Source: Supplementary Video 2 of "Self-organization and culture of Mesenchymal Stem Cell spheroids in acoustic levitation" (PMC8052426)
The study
The authors build a small transparent PDMS chip in which a 2 MHz-class ultrasonic transducer (driven at 2.15 MHz) makes a standing wave between itself and a glass reflector. Acoustic forces hold suspended cells at several stacked pressure nodes, without scaffold or contact. They test whether human mesenchymal stem cells (MSCs), isolated from adipose tissue, can be cultured this way for a day.

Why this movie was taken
It is the basic time-lapse of living MSCs kept in levitation; polystyrene beads were filmed separately. Cells were injected at 1.5 million/mL, and medium was perfused at 20 µL/h with the chip in an incubator. It is a single-panel side view of the cavity from a USB digital microscope, in ordinary colour with no fluorescent marker described. Each pale object in the vertical stack is a group of many cells held at one node, not a single cell. The printed clock runs from 00h00m to 23h45m (286 frames, so about 5 min per frame). Scale bar 1 mm. Which of the two chip designs is shown is not stated.

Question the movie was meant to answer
Do the levitated cell groups change in shape, size or position over a day, and if so when, and do all levels behave alike?

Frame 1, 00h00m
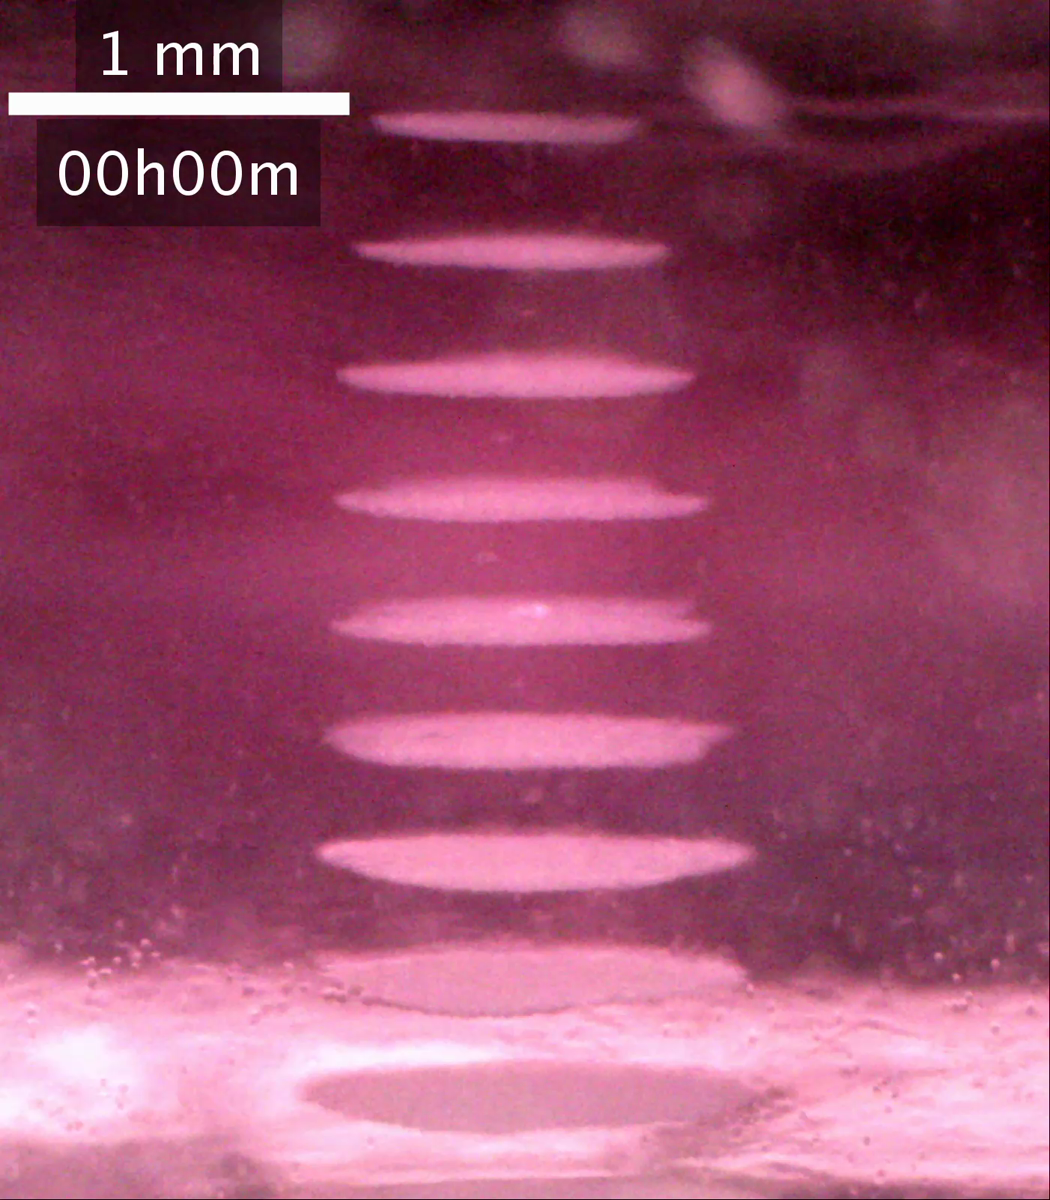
Human adipose-derived MSCs are being held in mid-medium by sound. Their density and compressibility differ from the medium's, so acoustic radiation force drives them to the pressure nodes, while weaker lateral forces gather them toward the beam axis. Nine cell layers are fully visible, about 0.36 mm apart, close to the half wavelength expected at 2.15 MHz, which supports one layer per node. The upper margin of what is probably a tenth shows at the lower edge of view. Perfusion and the incubator should supply nutrients, oxygen and warmth.

MSCs normally attach to a surface through integrins and spread. Here they have only each other and whatever matrix they secrete. In other suspension cultures, MSCs bind through cadherins and contract their actomyosin, rounding into spheroids. The experiment asks whether levitated layers do likewise, or stay put as passively packed particles would.

At the start, the cells form flat, lens-shaped sheets with tapered rims, roughly 0.8 mm wide at the top and 1.3 mm near the bottom. This shape fits strong axial and weaker radial trapping, with no sign yet of compaction. The lower layers look wider and thicker, probably because they captured more cells, perhaps through settling during loading, although a slightly oblique view could exaggerate thickness. Small notches at some rims suggest incomplete packing. Viability and adhesion cannot be read from this unlabelled view.

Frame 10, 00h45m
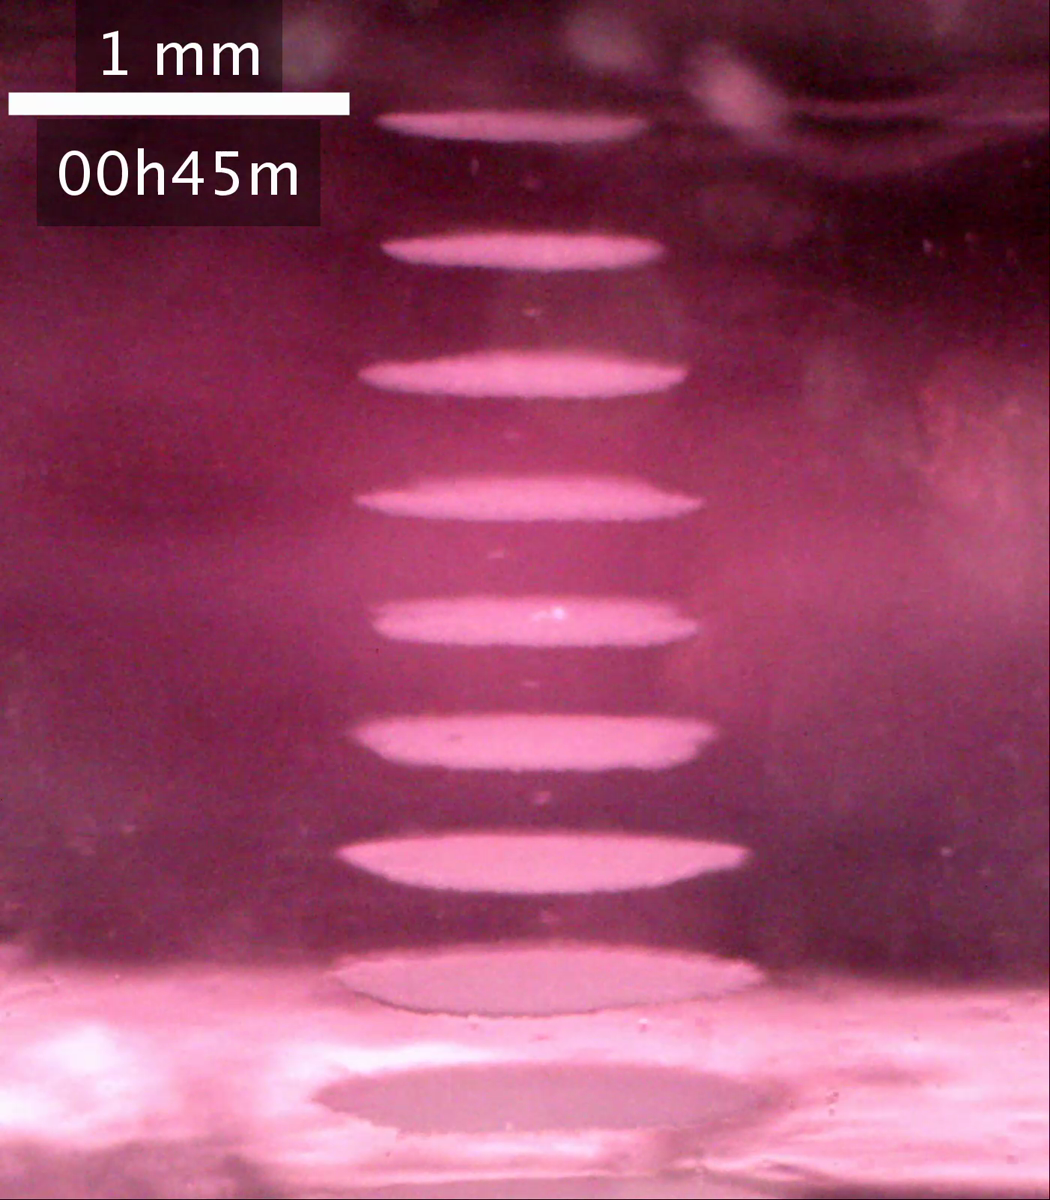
The layers are drawing in sideways while staying at their nodes, a first tightening rather than spheroid formation. The second to seventh layers narrow by roughly 6–14% (the fifth from about 1.1 to 0.96 mm), fastest in the first ten minutes or so. The top layer barely changes, and the lowest two are hard to measure against the bright background.

Spacing and thickness hardly change, so the axial trap remains steady. Shrinking width without thickening suggests closer packing, or loss or repositioning of loose rim cells. The early, decelerating course fits passive settling in the radial trap, probably with cadherin contacts beginning to form; contraction is possible but not shown. The retreat is larger on one side, partly because the stack shifts slightly, perhaps through flow or a moving trap centre.

Fewer loose particles remain around the lower stack: suspended cells or debris have probably settled, washed out or been captured. The layers show no clear growth from capture.

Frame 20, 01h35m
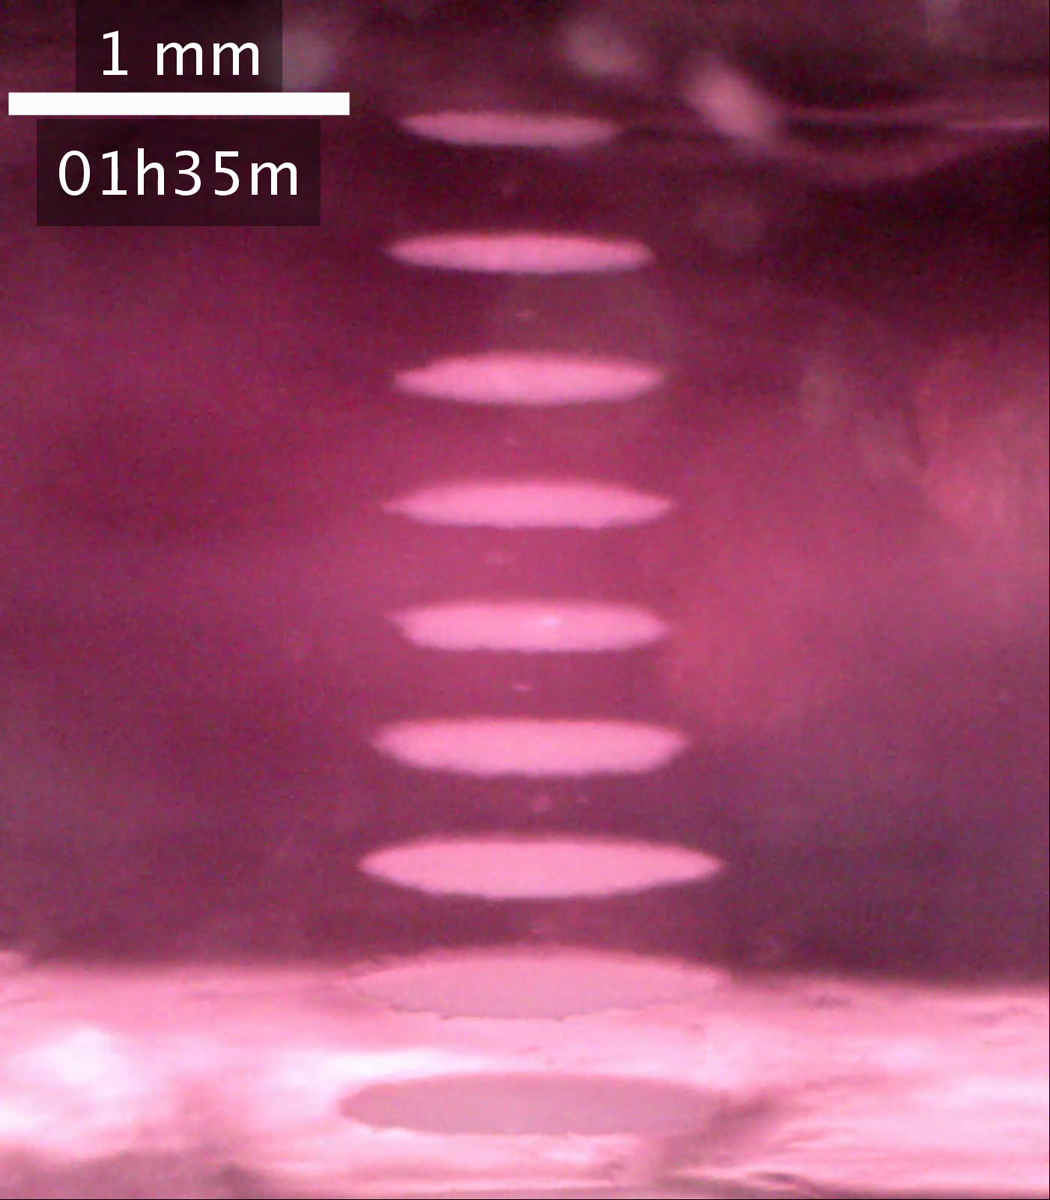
The MSC layers have gone from a slowing retreat to an accelerating one, which makes active tightening by the cells more likely. Most layers lose about 12–18% of their width (the fourth from about 1.02 to 0.85 mm). The middle and lower ones narrow slowly at first and fastest in the last ten minutes. Passive settling in a steady field should keep slowing, as the first note's interval did. Cadherin-linked cells pulling with actomyosin would fit a delayed pick-up, as in other MSC aggregates, though a stronger radial trap could also produce it.

From the third level down, both rims draw in by similar amounts, so these layers are shrinking around a nearly fixed trap axis. The top layer has joined in, while the second lags at about 6% because it loosens first: it widens by roughly a tenth around 01h00m, as the top two layers slip about 0.05–0.07 mm sideways, and both recover by about 01h25m. A sheet that can still be spread this way is probably only weakly bound. Thickness rises only slightly, so cells are probably packing more densely; no shedding stream is visible, but some cell loss remains possible. Several rims look smoother and blunter, but every layer is still a flattened sheet.

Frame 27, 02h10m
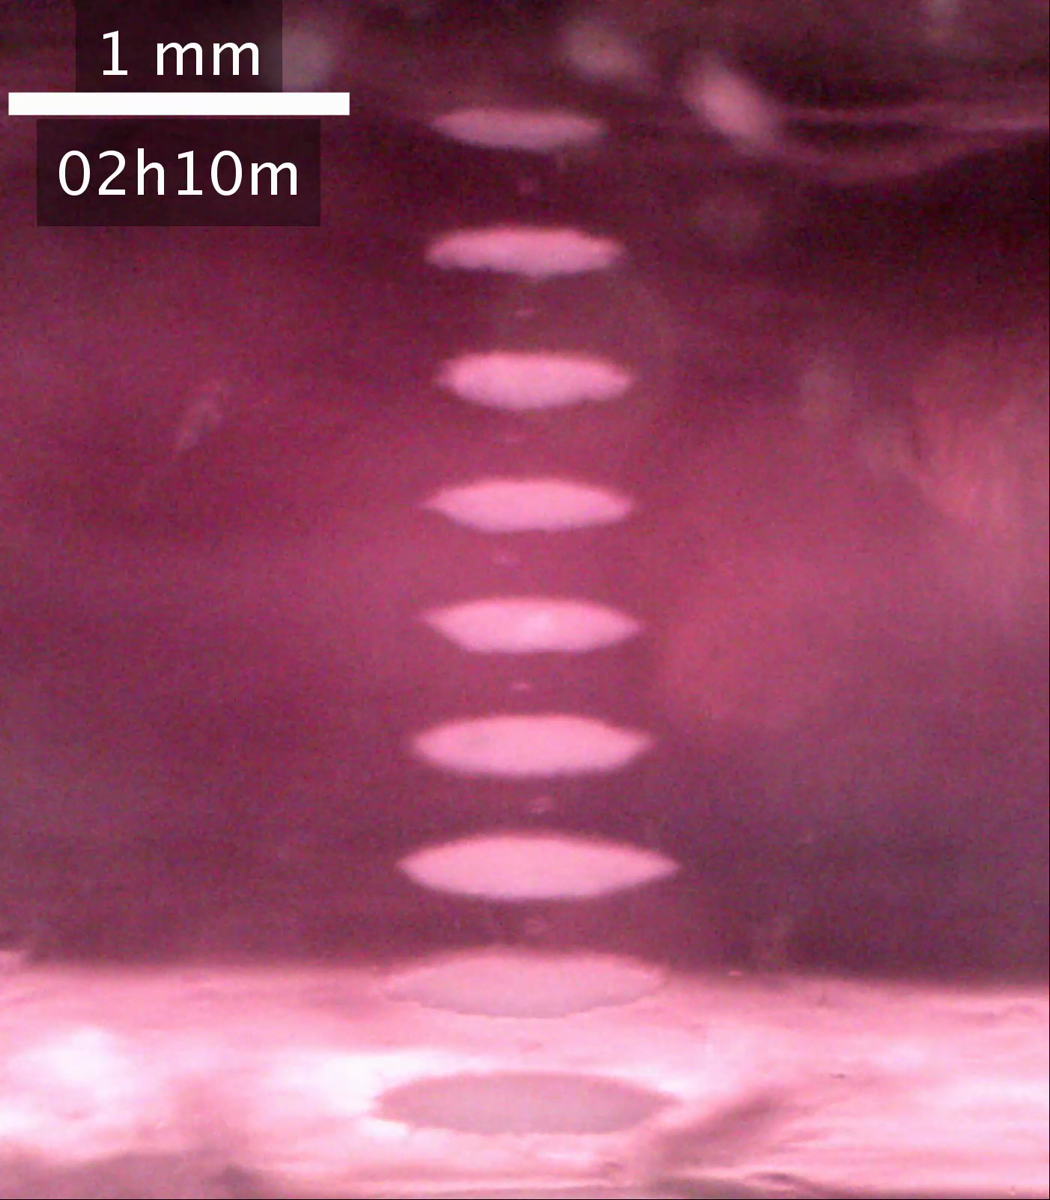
The MSC layers are now contracting hard, in near unison, and beginning to round up. All nine lose about 20–30% of their width in 35 minutes (the fourth from about 0.86 to 0.61 mm), roughly twice the earlier pace, at a fairly steady rate with no clear sign of slowing. The second layer, which had lagged, has caught up.

The layers also thicken in the middle, especially the upper and middle ones, so the fourth goes from about six times wider than thick to under four. Thickening against an axial trap that should flatten them, with node spacing unchanged, favours the cells pulling themselves together: probably cadherin-linked neighbours under actomyosin tension. A stronger radial trap remains possible.

Thickening does not nearly offset the narrowing: if the layers are round discs, their apparent volume falls by roughly 30–45%. Closer packing could explain this, though some cell loss cannot be excluded. The outlines have become angular and slightly ragged, suggesting uneven folding or packing at the margins, and none is yet a spheroid.

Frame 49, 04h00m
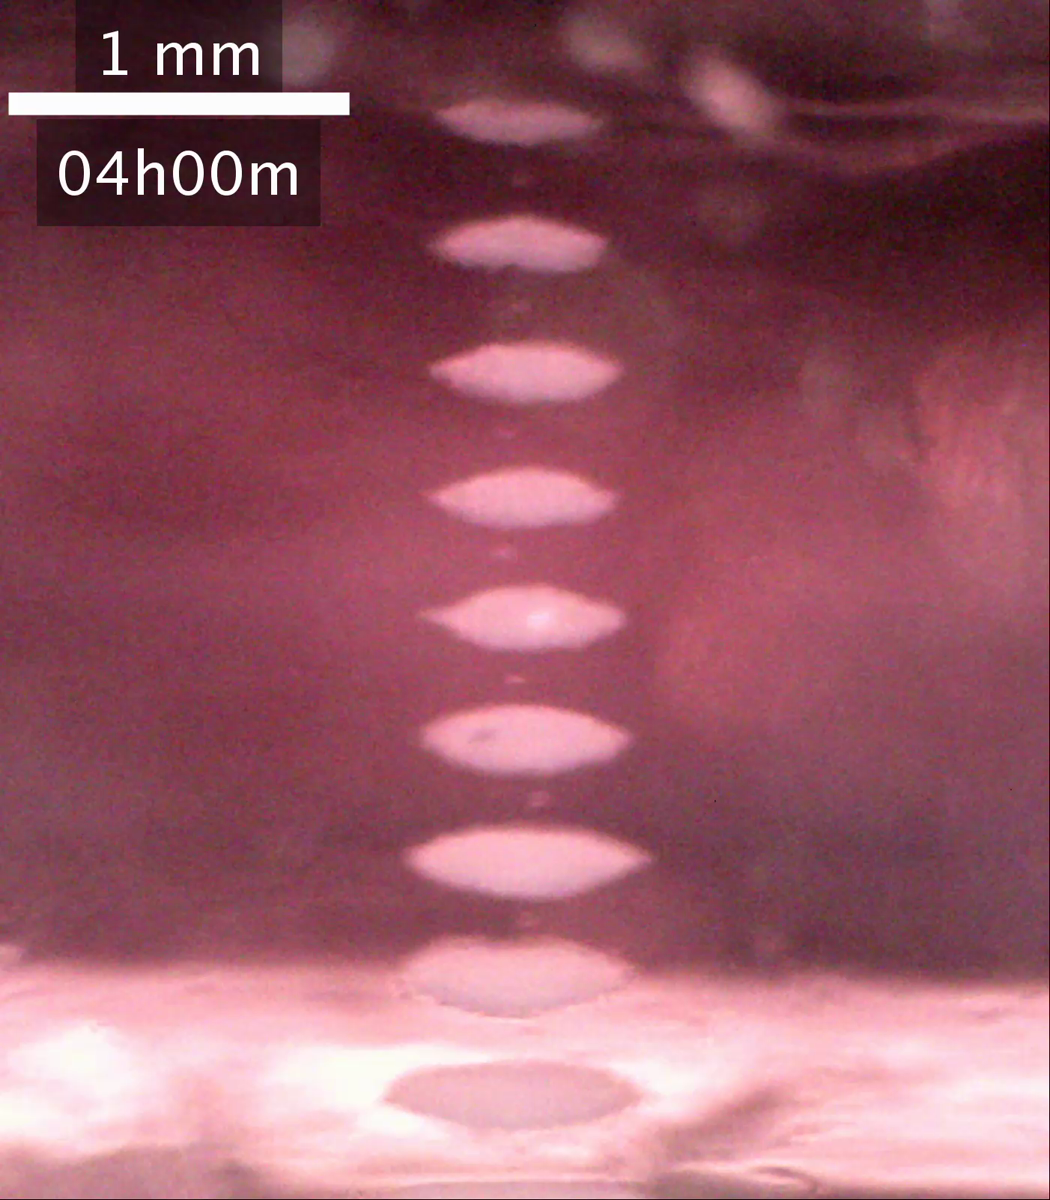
The MSC layers finish their fast contraction by about 02h30m, then hold almost the same shape until 04h00m. Lower layers end about 12–17% narrower (the seventh from 0.83 to 0.73 mm), while upper ones change by 0–12%. The third and fifth even widen again slightly after 02h30m as their rims draw out into points. Middles thicken slightly, so the fourth layer is now about three times wider than thick: a blunt lens, still no spheroid.

This shared pause suggests a force balance. Cell tension probably now meets the resistance of packed cells and the axial trap's flattening. In other spheroid cultures, aggregation and compaction are separate phases, both needing E-cadherin and actin in the cell lines tested (PMC6361217); a quiet step while contacts strengthen could lie between them here, unseen. The layers' cohesion is suggested by lasting irregularities: a pit in the sixth and a pointed tail on the fifth, which passive packing could also preserve.

The stack appears to rise about 0.02 mm with unchanged spacing, but fixed parts of the chip rise with it, so the nodes have probably stayed put. Specks midway between layers may be lipid droplets or bubbles, which sound pushes to antinodes.

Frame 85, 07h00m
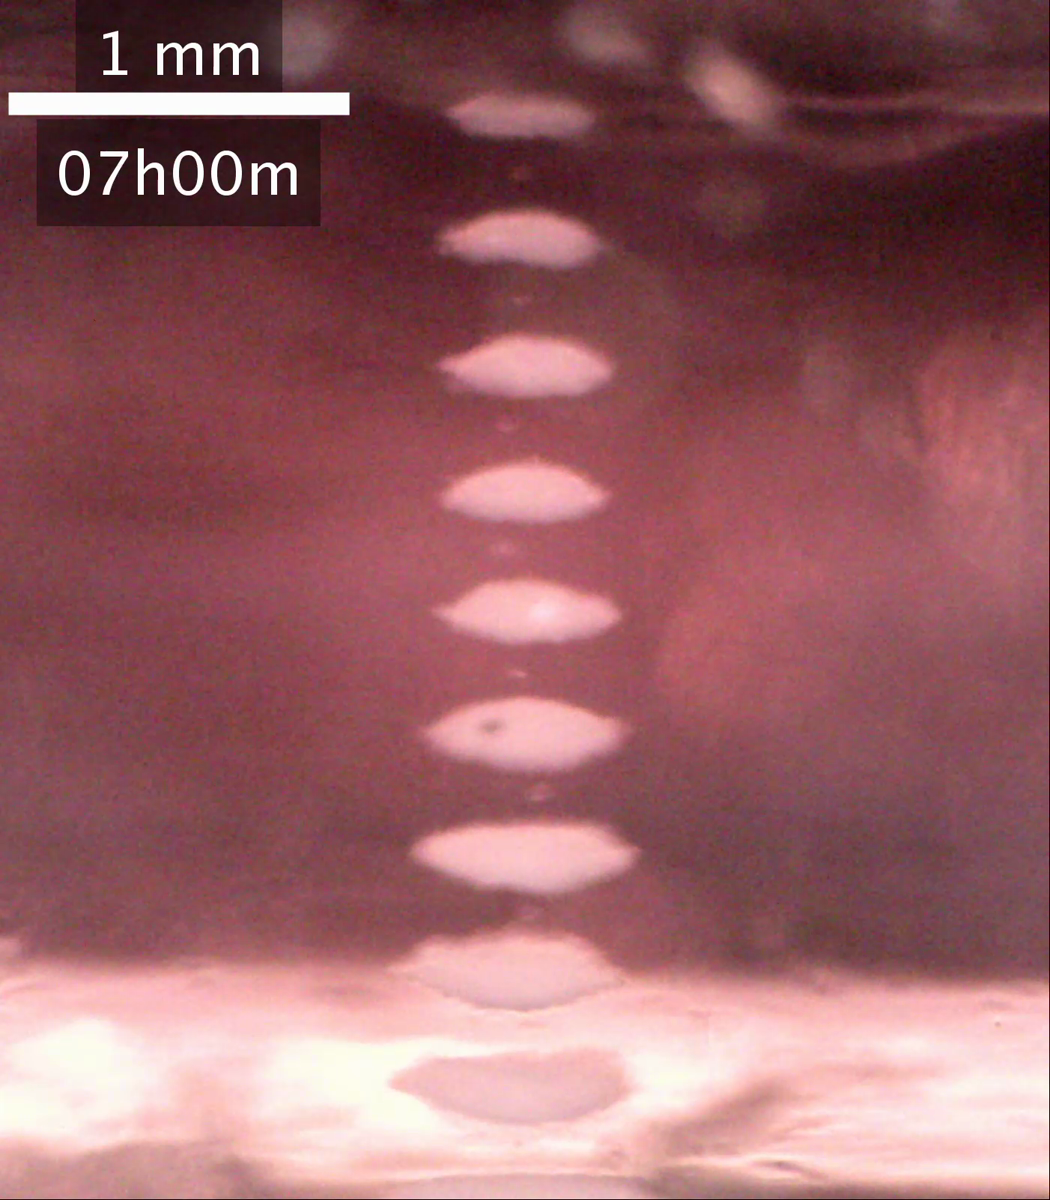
The MSC layers end their pause and start a second, slower contraction. They hold their width until about 05h00, then draw in faster toward 07h00, the fourth going from about 0.56 to 0.50 mm. This restart fits the earlier guess of a quiet phase: cells were probably strengthening cadherin contacts and building actomyosin tension until it again exceeded the resistance to packing.

The levels no longer act alike. Most narrow by about 7–12%, while the sixth and eighth barely change, which suggests that each group follows its own course rather than one field change. The stack and the specks between layers rise together by about 0.02 mm, but fixed structures at the top of the chip rise as much, so this is mostly a shift of the view and gives little reason to suspect the sound field.

Thickness hardly changes, so denser packing or some cell loss is likelier than rounding up. The sixth layer's pit stays in place but becomes rounder and darker, probably as surrounding cells close in around it. Blunter, angular shoulders on the seventh and ninth suggest uneven local pulling; none is a spheroid yet.

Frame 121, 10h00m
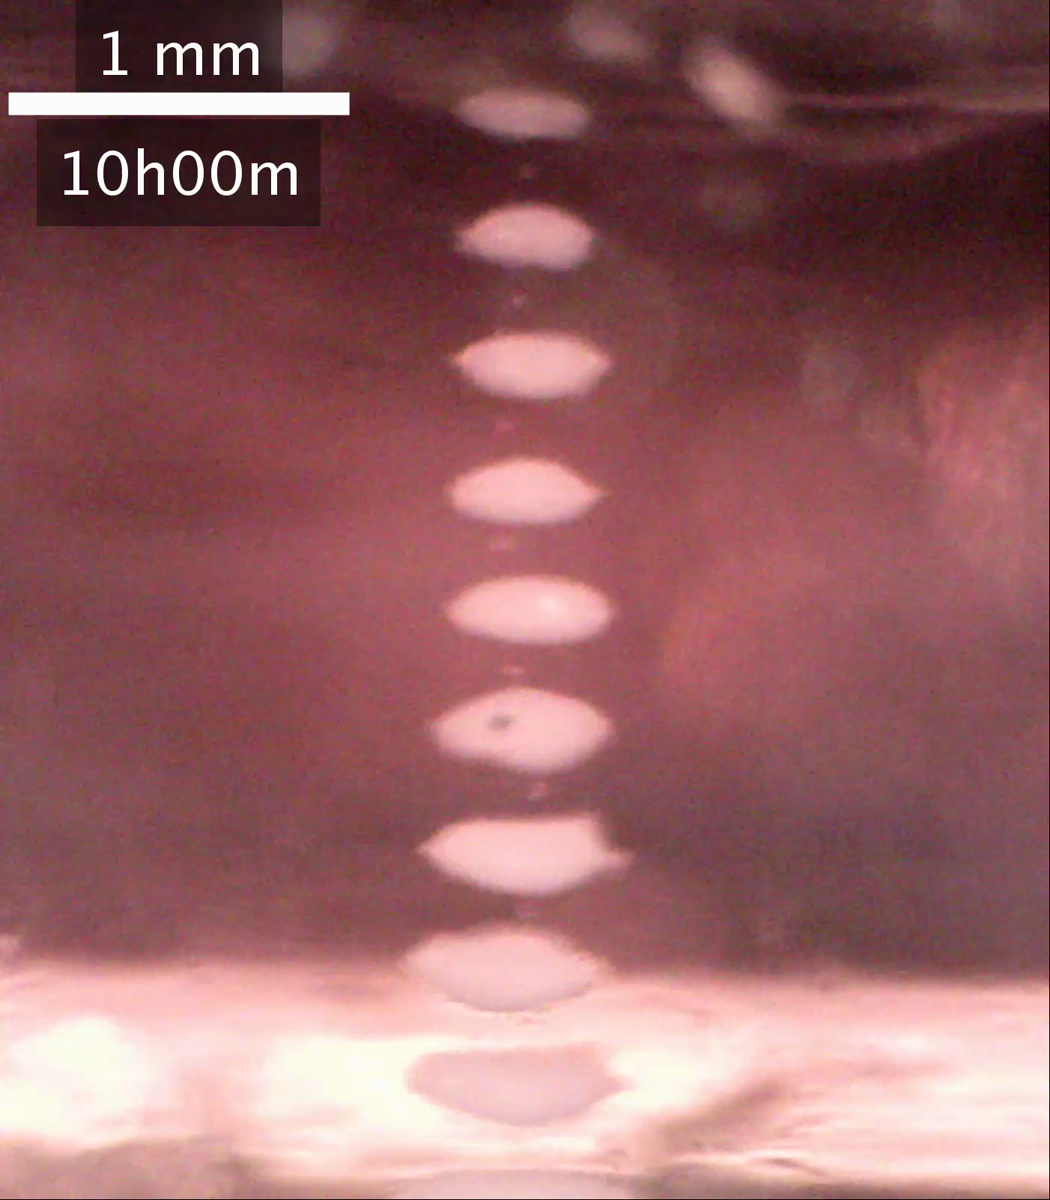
The MSC layers keep contracting slowly and now turn lost width into thickness, so rounding up has resumed. Most narrow by 6–11% over three hours; the second narrows most, from about 0.49 to 0.41 mm. The second and sixth layers thicken by roughly 15–18%, bringing both close to twice as wide as thick. Their apparent volume falls less than their width implies, so cells are probably being drawn from the rim toward the middle, as cohesive tissue under cadherin-linked actomyosin tension would do. The sixth and eighth, which had lagged, now join in, so the levels differ in timing more than in outcome.

The margins are remodelled locally. The fifth layer's pointed tail is gradually drawn in, leaving a smooth ellipse. The seventh develops a notch from about 08h00 that deepens above a protruding tip, probably because neighbouring cell clusters pull unevenly or fold. A uniform squeeze by the trap would not readily carve such a notch. The sixth keeps its pit, and none is a sphere yet.

